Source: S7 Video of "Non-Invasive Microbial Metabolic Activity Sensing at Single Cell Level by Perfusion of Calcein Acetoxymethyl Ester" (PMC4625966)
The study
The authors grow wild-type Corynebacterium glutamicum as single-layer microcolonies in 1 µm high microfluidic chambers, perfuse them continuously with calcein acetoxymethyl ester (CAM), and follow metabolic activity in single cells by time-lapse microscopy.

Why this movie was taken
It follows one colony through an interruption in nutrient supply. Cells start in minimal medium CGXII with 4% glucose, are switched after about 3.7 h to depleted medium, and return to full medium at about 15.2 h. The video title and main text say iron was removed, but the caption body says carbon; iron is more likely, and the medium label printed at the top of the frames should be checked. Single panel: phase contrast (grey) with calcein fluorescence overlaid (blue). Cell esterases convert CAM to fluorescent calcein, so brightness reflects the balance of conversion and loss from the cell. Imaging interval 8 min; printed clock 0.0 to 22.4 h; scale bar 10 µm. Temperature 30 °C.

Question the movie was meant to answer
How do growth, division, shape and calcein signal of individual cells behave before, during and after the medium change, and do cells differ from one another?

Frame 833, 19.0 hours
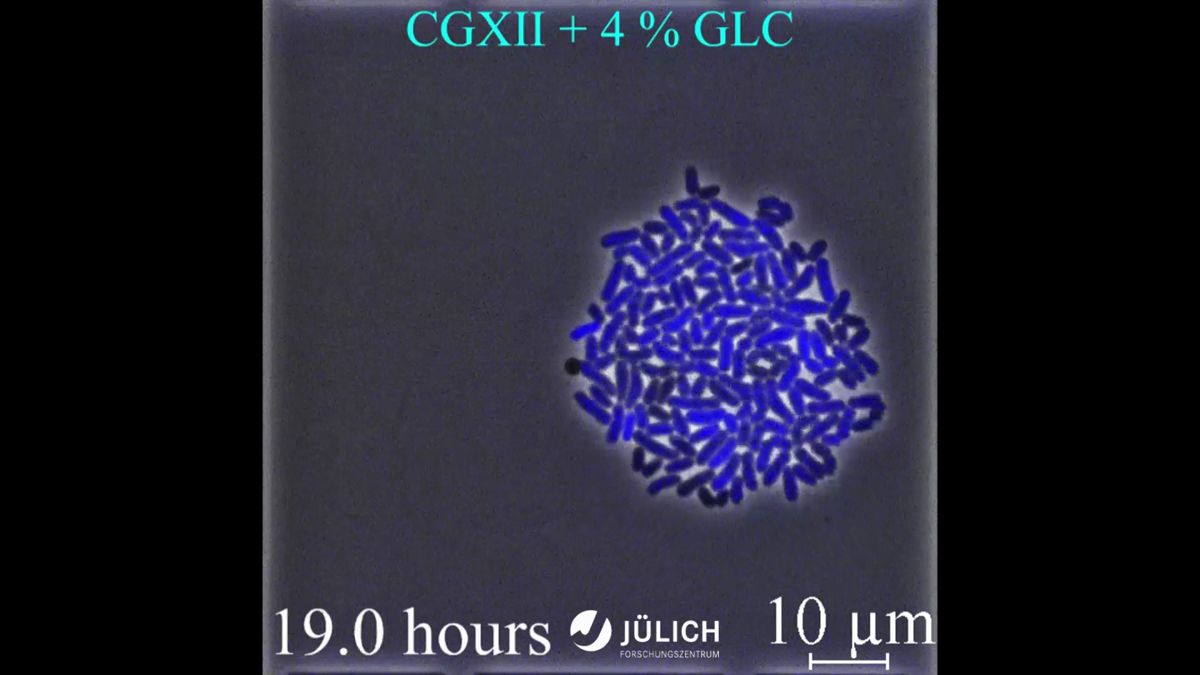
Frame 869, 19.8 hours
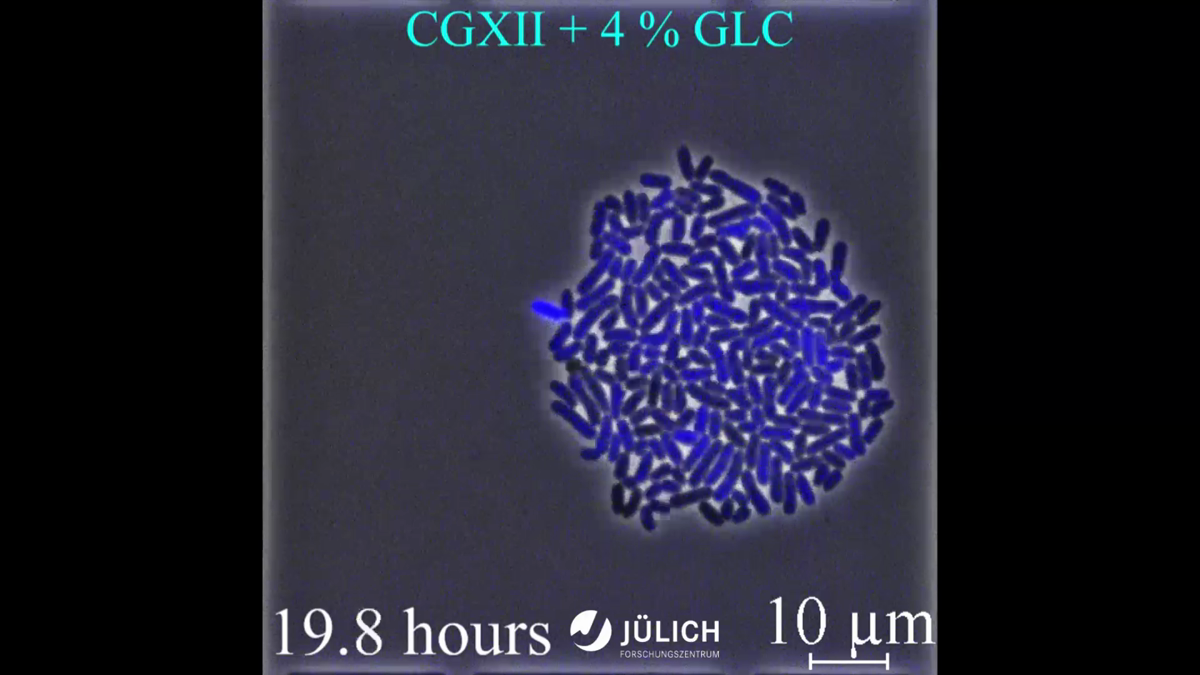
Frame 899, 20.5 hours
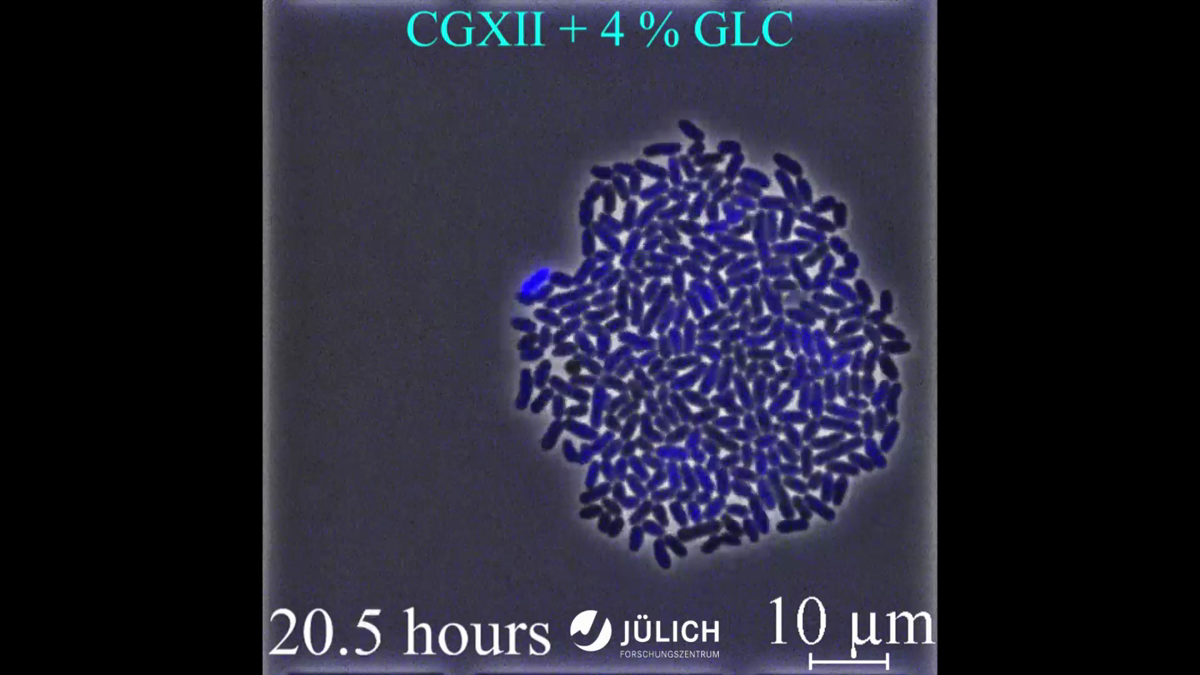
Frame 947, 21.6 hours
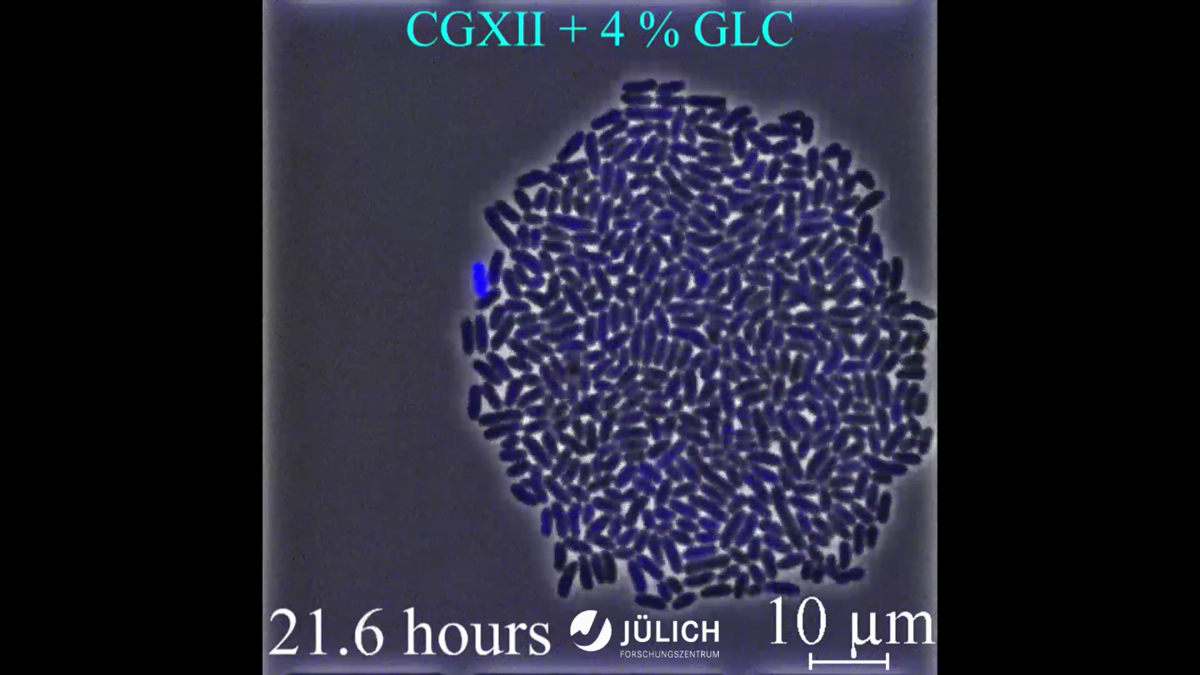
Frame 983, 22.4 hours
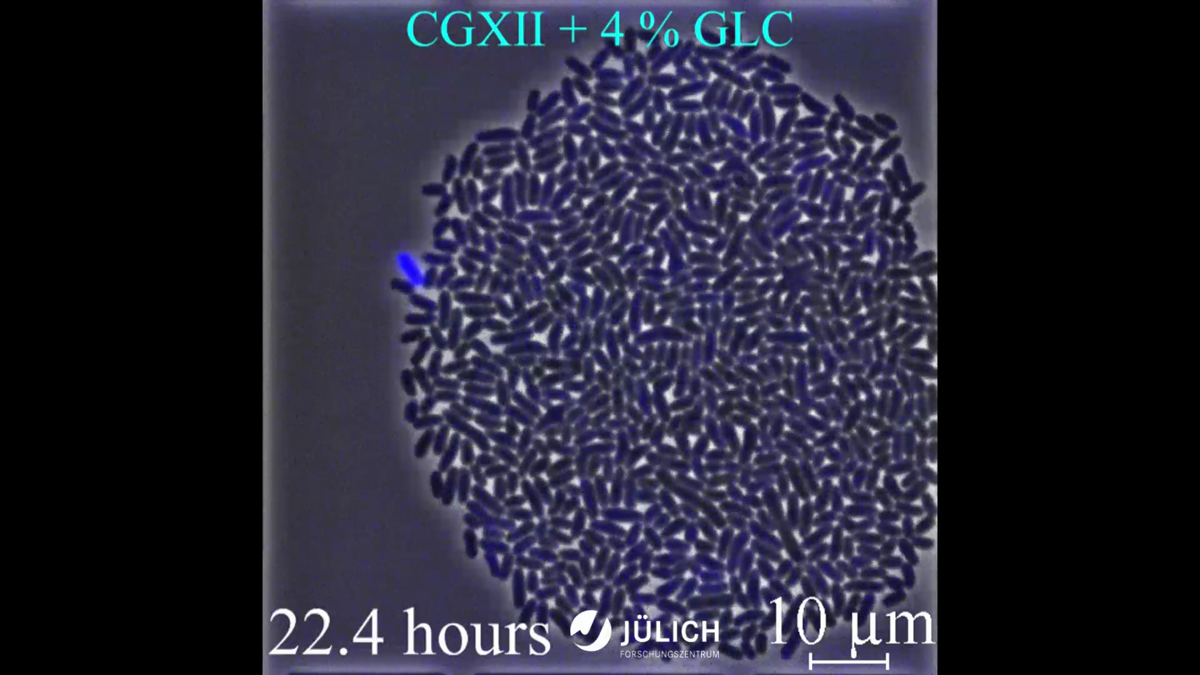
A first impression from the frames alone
One daughter of a single division becomes a hyper-bright rod that stops growing while its dim sister keeps dividing. Seen: the rod comes from a division at about 18.6 h. It outshines all other cells by 19.0-19.2 h, then stays about 4.2 µm long without visible division to 22.4 h. Its sister's lineage elongates, divides and snaps, and the surrounding colony dims several-fold. The notes' lower-gain close-up shows the signal rising, falling and recovering, so this cell still gains and loses dye. Known: calcein is retained only behind an intact membrane, and other work reports intense calcein in non-growing, antibiotic-tolerant C. glutamicum. Inference: this is spontaneous entry into an arrested, high-retention state in rich medium after iron starvation. It could be a persister-like cell, an exporter-deficient cell, an SOS- or prophage-arrested cell, or a cell with an envelope made more permeable to CAM. Two sisters reaching opposite states in under an hour points to something unequal at division.

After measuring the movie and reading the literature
Authors already showed this bright, non-growing cell
After iron was given back, one newborn bacterium stopped growing and filled with fluorescent dye while its sister kept dividing; this is real, but the authors filmed, plotted and described this very cell in their own paper.

What was not tested comes first. No never-starved colony was opened, and nothing in the movie reports SOS, prophage, membrane potential or antibiotic tolerance. The claim rests on 1 cell, seen in 1 of 2 iron-recovery colonies.

Within those limits the first reader saw correctly. About three hours after iron returns, a rod on the left rim divides and snaps beside the fixed particle. One daughter becomes the brightest object in the colony and stays a single rod to the end; the other elongates and its line divides at least twice. In the authors' close-up, half-height length moves from 92 to 97 px between about 19.4 and 20 h, then stays at 95-99 px, about 3.5 µm. Meanwhile median colony brightness falls about four-fold.

Two details change the reading. The bright cell was not born bright: blue signal was 101 in the mother and about 49-64 in the rod and attached sister just after the snap, below the colony mean of about 120-130. Several other snapped rim cells also look dim, and the paper says daughters are dimmer than mothers. So the sisters did not part by unequal sharing of dye. And the main movie clips this cell. The close-up shows a rise to 192 near 20.1 h, a fall to 107 near 21.2 h and a return to 160. Far background is flat through the rise and fall. The return is less secure: the rod also widens then, background wanders by about 3 grey levels, and the halo test in the main movie agrees only weakly.

Why the cell arrested cannot be decided. An iron upshift after starvation can trigger SOS and prophage CGP3 in some cells (PMC6173762), and calcein-bright, non-growing cells survive antibiotics (PMC5007472). Against an iron-specific cause, the second iron colony has no comparable cell at the end, while carbon recovery yields many bright cells that Fig 9 marks as non-dividing. 'Persister', 'prophage-arrested' and 'unequal at division' remain untested labels.

Most important, the paper already reports this cell. S9 Video is a close-up of it, with the same particle, snap and clock. Fig 8B plots the rise and first fall, Fig 8E pictures it at 20.0 h, Fig 3A defines its class, and the text names the state non-growing but metabolically active. Only the late recovery of signal is left unplotted. The finding is real, published by its authors, and of low remaining interest.

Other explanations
1. Two overlapping cells, focus or display artefact as the source of the bright cell: about 0.02. Against: single smooth rod profile, half-height width 32-39 px, the cell moves and rotates with the rim, far background flat, and the paper's own quantified trace shows it. For: S7 is saturated here, which hides the dynamics. For the late re-rise alone, focus or illumination drift is more likely than this (about 0.25).
2. SOS or CGP3 prophage arrest after iron upshift, as the cause: about 0.25. For: iron upshift after starvation induces SOS and CGP3 in a subpopulation (PMC6173762). Against: no reporter here, no lysis by 22.4 h; the same kind of bright non-dividing cell arises after carbon starvation too, so iron is not required for the class.
3. Antibiotic-tolerant, persister-like state: about 0.25 as a label, not exclusive with 2. For: calcein-bright, PI-negative non-growing cells under antibiotics (PMC5007472). Against: tolerance and regrowth not tested.
4. Exporter or energy failure, or raised CAM permeability, as the proximate reason for brightness: about 0.4. For: filling outpaces the neighbours. Against complete exporter loss: core signal later falls from 192 to 107.
5. Unequal inheritance of dye: about 0.03. Against: both daughters dim after birth. Unequal inheritance of another factor is not excluded; the sisters were of unequal length at birth.

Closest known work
Nearest: PMC4625966 (opened, source): the same cell, same claim; nothing differs except the late re-rise and the sister's divisions.
PMC5007472 (opened at search terms): same species; highly calcein-fluorescent, PI-negative, non-growing cells, called apparently tolerant. Differs: antibiotic trigger; membrane integrity shown with PI.
PMC6173762 (opened at search terms): iron upshift after starvation induces SOS and prophage CGP3 in a subpopulation. Differs: no calcein; a possible cause only.

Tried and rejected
Watershed segmentation of whole colonies picked up background; its medians, counts and rankings (second part of) are not used and were replaced by smoothed local-maximum ranking. Cell counting at the last frame merged cells into 79 and 42 objects and is not used. Fixed-threshold length grows with brightness and was replaced by half-height length. Opening S6 before decoding failed. Overlap, display scaling and unequal dye inheritance were tested and rejected as explanations.

